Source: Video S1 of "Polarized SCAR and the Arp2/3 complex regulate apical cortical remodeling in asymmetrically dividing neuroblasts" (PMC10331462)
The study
The authors use live imaging, small-molecule inhibitors, mutants and RNAi in neuroblasts (neural stem cells that divide asymmetrically) from Drosophila larval brains. They ask what the Arp2/3 complex, which nucleates branched actin filaments, and its activator SCAR do at the cell membrane and cortex during mitosis.

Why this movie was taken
It compares a control with a cell in which Arp2/3 is inhibited. Left, labelled Control: a neuroblast given CK-689, the inactive equivalent compound. Right: a neuroblast given the Arp2/3 inhibitor CK-666 (methods: 400 µM each). Grey is the membrane marker PLCΔPH::GFP, which binds the lipid PIP2 and labels plasma membrane but not internal membranes. Red is not described in the caption; it is probably the microtubule marker mCherry:Jupiter, as in the related figure. Each panel is a maximum intensity projection. No clock is printed and the frame interval is not stated for this movie. Scale bars 5 µm. The left panel is black in the last frame. The apical side is not labelled.

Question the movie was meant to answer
Does inhibiting Arp2/3 change how the surface membrane of a neuroblast is organised as it divides, and if so, where and when?

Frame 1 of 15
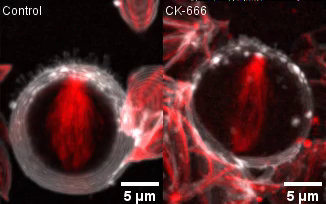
Each panel shows a neural stem cell from the fly larval brain preparing to divide unequally, into a large self-renewing neuroblast and a small daughter that goes on to make neurons or glia. In other work, polarity proteins gather at the apical cortex, the spindle aligns with that axis, and actomyosin under the membrane rounds and then cleaves the cell. That membrane is not a uniform sheet: neuroblasts carry folds and fine protrusions, a surface reserve that actin can gather and position. Arp2/3 builds branched actin, so CK-666 tests whether those branches organise it.

Both cells are in mitosis, probably around metaphase: each is round, with a bipolar spindle (probably Jupiter-labelled microtubules) and no furrow. PLCΔPH shows an uneven surface already. The control bears fine, hair-like protrusions and dense membrane patches around one spindle pole, while the opposite side is smooth; this richer pole is probably apical. The evenly spaced rings there likely come from stacking optical slices, not from folds. The CK-666 cell also has short protrusions and bright patches toward one pole, so Arp2/3 inhibition has not abolished this asymmetry. Its patches look more like separate spots, some along the flank, but one cell at one moment cannot attribute that to the drug.

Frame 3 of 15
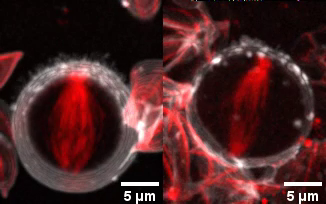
Both neuroblasts stay in a metaphase-like state, with bipolar spindles, round outlines and no furrow, so any difference in the membrane now precedes cytokinesis.

In the control, the membrane reserve around the richer pole is being remodelled but keeps its place. The hair-like protrusions change shape, and the bright PLCΔPH patches beneath them rearrange into finer, streakier texture, while the opposite hemisphere stays smooth. Turnover of cortical actin, including Arp2/3-built branches, could drive this, although projection and a slight shift of the cell may alter the texture too.

In the CK-666 cell, the spots at the pole and along the flank mostly remain recognisable in similar positions, which hints at less remodelling but could equally reflect stable folds or vesicles. Its spindle tips roughly ten degrees further off the polarity axis, so it is probably still being pulled by motors on astral microtubules. Such swings are common in mitosis and are not evidence of a drug effect.

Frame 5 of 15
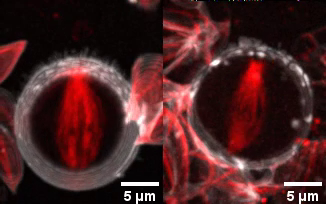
Both neuroblasts are still in a metaphase-like state. Neither has elongated or begun to furrow, so the membrane is being compared before the contractile ring can draw on it.

In the control, the spindle microtubules now resolve into distinct bundles with small dark gaps beyond mid-spindle, away from the richer pole. The gaps probably mark chromosomes that exclude microtubules, with kinetochore fibres between them, although projection and a change in focus could contribute. The PLCΔPH-rich cap keeps its short hairs and streaky patches, while the opposite hemisphere stays smooth. The membrane reserve is therefore polarised before anaphase.

In the CK-666 cell, bright spots persist around the corresponding pole and lie in short rows along one flank, above a rounded internal or infolded body that stays in place. The protrusions at the pole are mostly rounded domes about 1 µm across, with only an occasional thin hair. They resemble blebs, where membrane lifts off a weakened cortex. In T cells, lowering Arp3 replaces lamellipodia with balloon-like blebs (PMC7028084), so loss of branched actin could explain them here. The domes were already present when recording began, so this is not yet a demonstrated response.

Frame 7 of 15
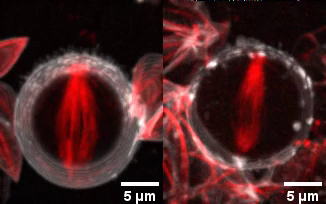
Both neuroblasts seem to be nearing the end of metaphase or just starting anaphase, but neither has elongated or furrowed. In the control, the spindle has narrowed and the dark gaps have become long slits between microtubule bundles, with a fine strand reaching the cortex at the smooth pole. In the CK-666 cell, the spindle has swung more upright, is slimmer, and is now dimmer in the middle than toward its poles. Rebundling as chromosomes start to separate could explain both, but so could spindle rotation in projection, since the chromosomes are unlabelled.

The surface membrane has not yet reorganised along with the spindle. In the control, PLCΔPH still marks a finely streaked, hair-bearing cap, and the streaks shift within it without spreading over the smooth hemisphere. In the CK-666 cell, the flank rows, bright spots and rounded body stay largely in place, and the bleb-like domes keep about the same height at its pole. The control's streaks now hold their pattern nearly as well as these spots do, so a slower turnover in the treated cell is less convincing. What separates the two membranes is more the form of the reserve, with hairs and streaks in one and domes and discrete spots in the other.

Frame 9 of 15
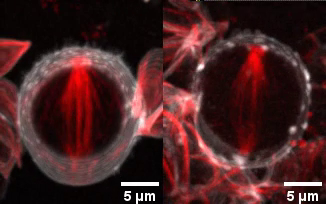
Both neuroblasts have now probably entered anaphase and begun to elongate along the spindle, with no clear furrow yet. The control grows from about 18.9 to 19.6 µm from pole to pole and tapers toward its smooth pole; the CK-666 cell lengthens too. In both, microtubules fan from the membrane-rich pole around a thinner central spindle, as expected when kinetochore fibres shorten and asters grow. In other neuroblasts the apical aster is the larger one, which supports calling this pole apical. Elongation and spindle reorganisation therefore still start when Arp2/3 is inhibited.

The apical membrane begins to move basally in both cells. In the control, the PLCΔPH-rich texture reaches further down the flanks toward the equator, while the opposite pole stays smooth. In the CK-666 cell, the bright spots slide away from the apical pole along both flanks, so its membrane is not frozen, and some spots near the pole dim or thin into streaks. The pole carries separate rounded domes. In other neuroblasts, membrane features gathered apically by metaphase reverse direction and move basally once anaphase begins, following an actin-dependent polarity cycle (PMC8174105). The same flow probably acts here, though apical expansion also widens the distance between spots and pole. What differs is the cargo: fine texture in the control, discrete spots in the treated cell.

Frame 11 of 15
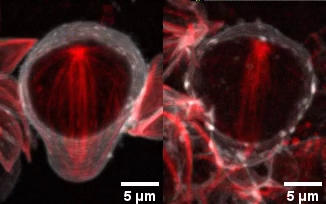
Both neuroblasts are now shaping an unequal division: the apical side bulges while the basal end narrows into the future small daughter, so Arp2/3 inhibition has not prevented polar expansion or the start of basal furrowing. The control becomes pear-shaped and reaches about 22 µm, mostly because its apical pole advances, with a broad apical aster sweeping toward the cortex. The CK-666 cell indents along its lower flanks. In other neuroblasts, myosin leaves the apical cortex first (PMC5680339), letting pressure expand that pole while actomyosin flows toward the furrow.

The membrane responds differently. In the control, the apical cap loses most of its hairs and dense patches as it bulges, leaving fine streaks over a smoother surface, while the textured zone moves down the flanks. The reserve is probably partly unfolded to supply area and partly carried basally. In the CK-666 cell, the apical pole also thins, keeping a few small bumps and a spot, but its bright spots travel as discrete clumps along both flanks toward the furrow. The rounded body moves with them and now sits at the furrow rim. Folded, bright membrane is also appearing inside the emerging small daughter, where the control bud is smooth. Flow therefore seems intact while the membrane it carries stays clumped, as expected if branched actin keeps the reserve finely divided.

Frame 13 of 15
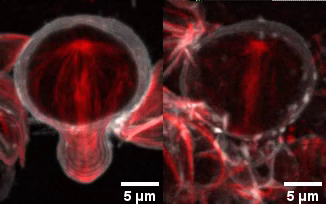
The control neuroblast is now closing its furrow: the actomyosin ring has probably drawn the basal side into a neck roughly 7–8 µm wide, separating a rounded bud, the future small daughter, from an apical half that has broadened into a near-sphere. Its microtubules run through this neck as a compacting central spindle, brighter midway, while the apical aster flattens and spreads sideways, typical of late anaphase to telophase. The CK-666 cell does the same despite the neighbours pressing on it: its apex broadens, its mid-spindle bundles, and the bright membrane marking either side of its furrow closes from about 11 to 9 µm apart, outlining a small basal daughter. Furrow ingression therefore proceeds without full Arp2/3 activity.

The control's apical membrane has lost its last patches and become almost uniformly smooth, with small bright patches left near the neck and a smooth bud. The CK-666 apical pole smooths too, apart from faint spots, so clearing the apex does not strictly need Arp2/3. One flank clears as its large spot is carried down to the neighbour contact beside the furrow, while on the other flank a chain of spots crowds toward the furrow. Inside the small daughter, membrane stands out as bright ribbons and folds. Cortical flow probably delivers membrane to this region, where it stays bunched; neighbours add some of the signal.

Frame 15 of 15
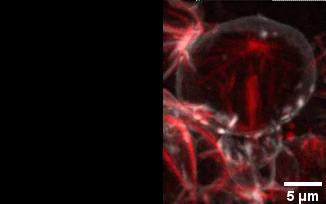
The CK-666 neuroblast reaches a telophase-like stage: its central spindle compacts into a short bar clearly separated from the apical aster, whose microtubules now fan sideways. The gap between them probably holds the apical chromosomes. The furrow keeps closing around the bar's basal end, with the bright rims on either side now about 8 µm apart, close to the control's neck of about 7 µm just before its recording ended. The control had formed a similar bright midzone running into that neck. Arp2/3 inhibition therefore has blocked neither this late spindle reorganisation nor ingression, though the movie stops before either cell separates.

The treated cell's membrane stays uneven. Most of its apical surface is smooth, but PLCΔPH-bright spots persist near the pole, and one flank still carries a chain of discrete spots edging toward the furrow. The small daughter remains filled with bright folds and ribbons, although contact with neighbours could help crumple it. In the control, both the apical surface and the bud were nearly uniform, with bright material mainly beside the neck, partly at a neighbour's contact. Overall, the two cells differ in protrusion form from metaphase, and along the flanks, furrow and small daughter from anaphase, consistent with branched actin keeping membrane finely distributed, although this is one cell per condition.

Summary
The fly neuroblast divides unequally while reshaping a polarised surface membrane. No frame interval is given, so timing is by frame number. In frames 1–7, both cells were round and probably in metaphase. The control carried a broad, presumably apical cap of separate hairs and PLCΔPH-rich streaks, with a smooth opposite side. The CK-666 cell had rounded, bleb-like domes about 1 µm across and discrete bright spots.

From frames 8–9, both cells elongated, probably in anaphase, and apical membrane moved basally in both: fine texture in the control, separate spots along both flanks in the treated cell. By frame 11, the apical side was bulging and the basal side narrowing; the control grew from about 19 to 24 µm from pole to pole by frame 14, mainly by apical advance, and its cap flattened. By frame 13, the control had a neck and a smooth bud. The CK-666 furrow also closed in, from about 11 to 8 µm between its rims (frames 11–15), around a small daughter full of bright folds. Arp2/3 inhibition therefore did not stop spindle reorganisation, polar expansion or furrow ingression. Actomyosin flow probably moves the membrane, as in other neuroblasts (PMC8641948), but actin and myosin are unlabelled.

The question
Partly. In these two cells, the membrane differs before and during division. In metaphase, the apical protrusions differ in form: many fine hairs in the control, sparse blunt domes and spots with CK-666. From anaphase, both cells clear the apex and carry membrane basally, but the treated cell's stays clumped along a flank, at the furrow and in the small daughter, while the control smooths by frame 13. This fits branched actin supporting fine protrusions and keeping gathered membrane finely divided; it does not show that flow needs Arp2/3. One cell per condition, no view before treatment, neighbours around the treated cell's base and the missing final control frame prevent a firm conclusion. The control also shows a wider projected band of surface (about 3 µm, against 1.5 µm on the treated flank), so texture cannot be compared strictly.

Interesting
First, the control's hairs and patches disappear as its apex expands, mostly in frames 9–11, so they may be a membrane reserve. I am fairly sure of the association but not the cause, since texture is also carried basally and added vesicles could supply area. Three-dimensional surface measurements, with exocytosis blocked, would test it.

Second, the CK-666 cell's spots move basally as discrete units from frame 8, and folds fill its small daughter from frame 11. Flow may deliver membrane that cannot be redistributed without branched actin. I am confident of the movement, less of the cause, because neighbours may crumple the daughter. Fast imaging of PLCΔPH with myosin, with and without myosin inhibition and in isolated cells, would test this, and SCAR RNAi would check that it reflects Arp2/3 loss.

Third, a rounded PLCΔPH-positive body just under 1 µm across lies inside the treated cell's flank, moves to the furrow rim by frame 11 and later dims there. It may be a deep infolding or an internalised vesicle; its travel with the surface spots favours attachment to the surface. Confidence is low, because projection hides its connections. An extracellular membrane dye added during mitosis, or electron microscopy, could distinguish these.

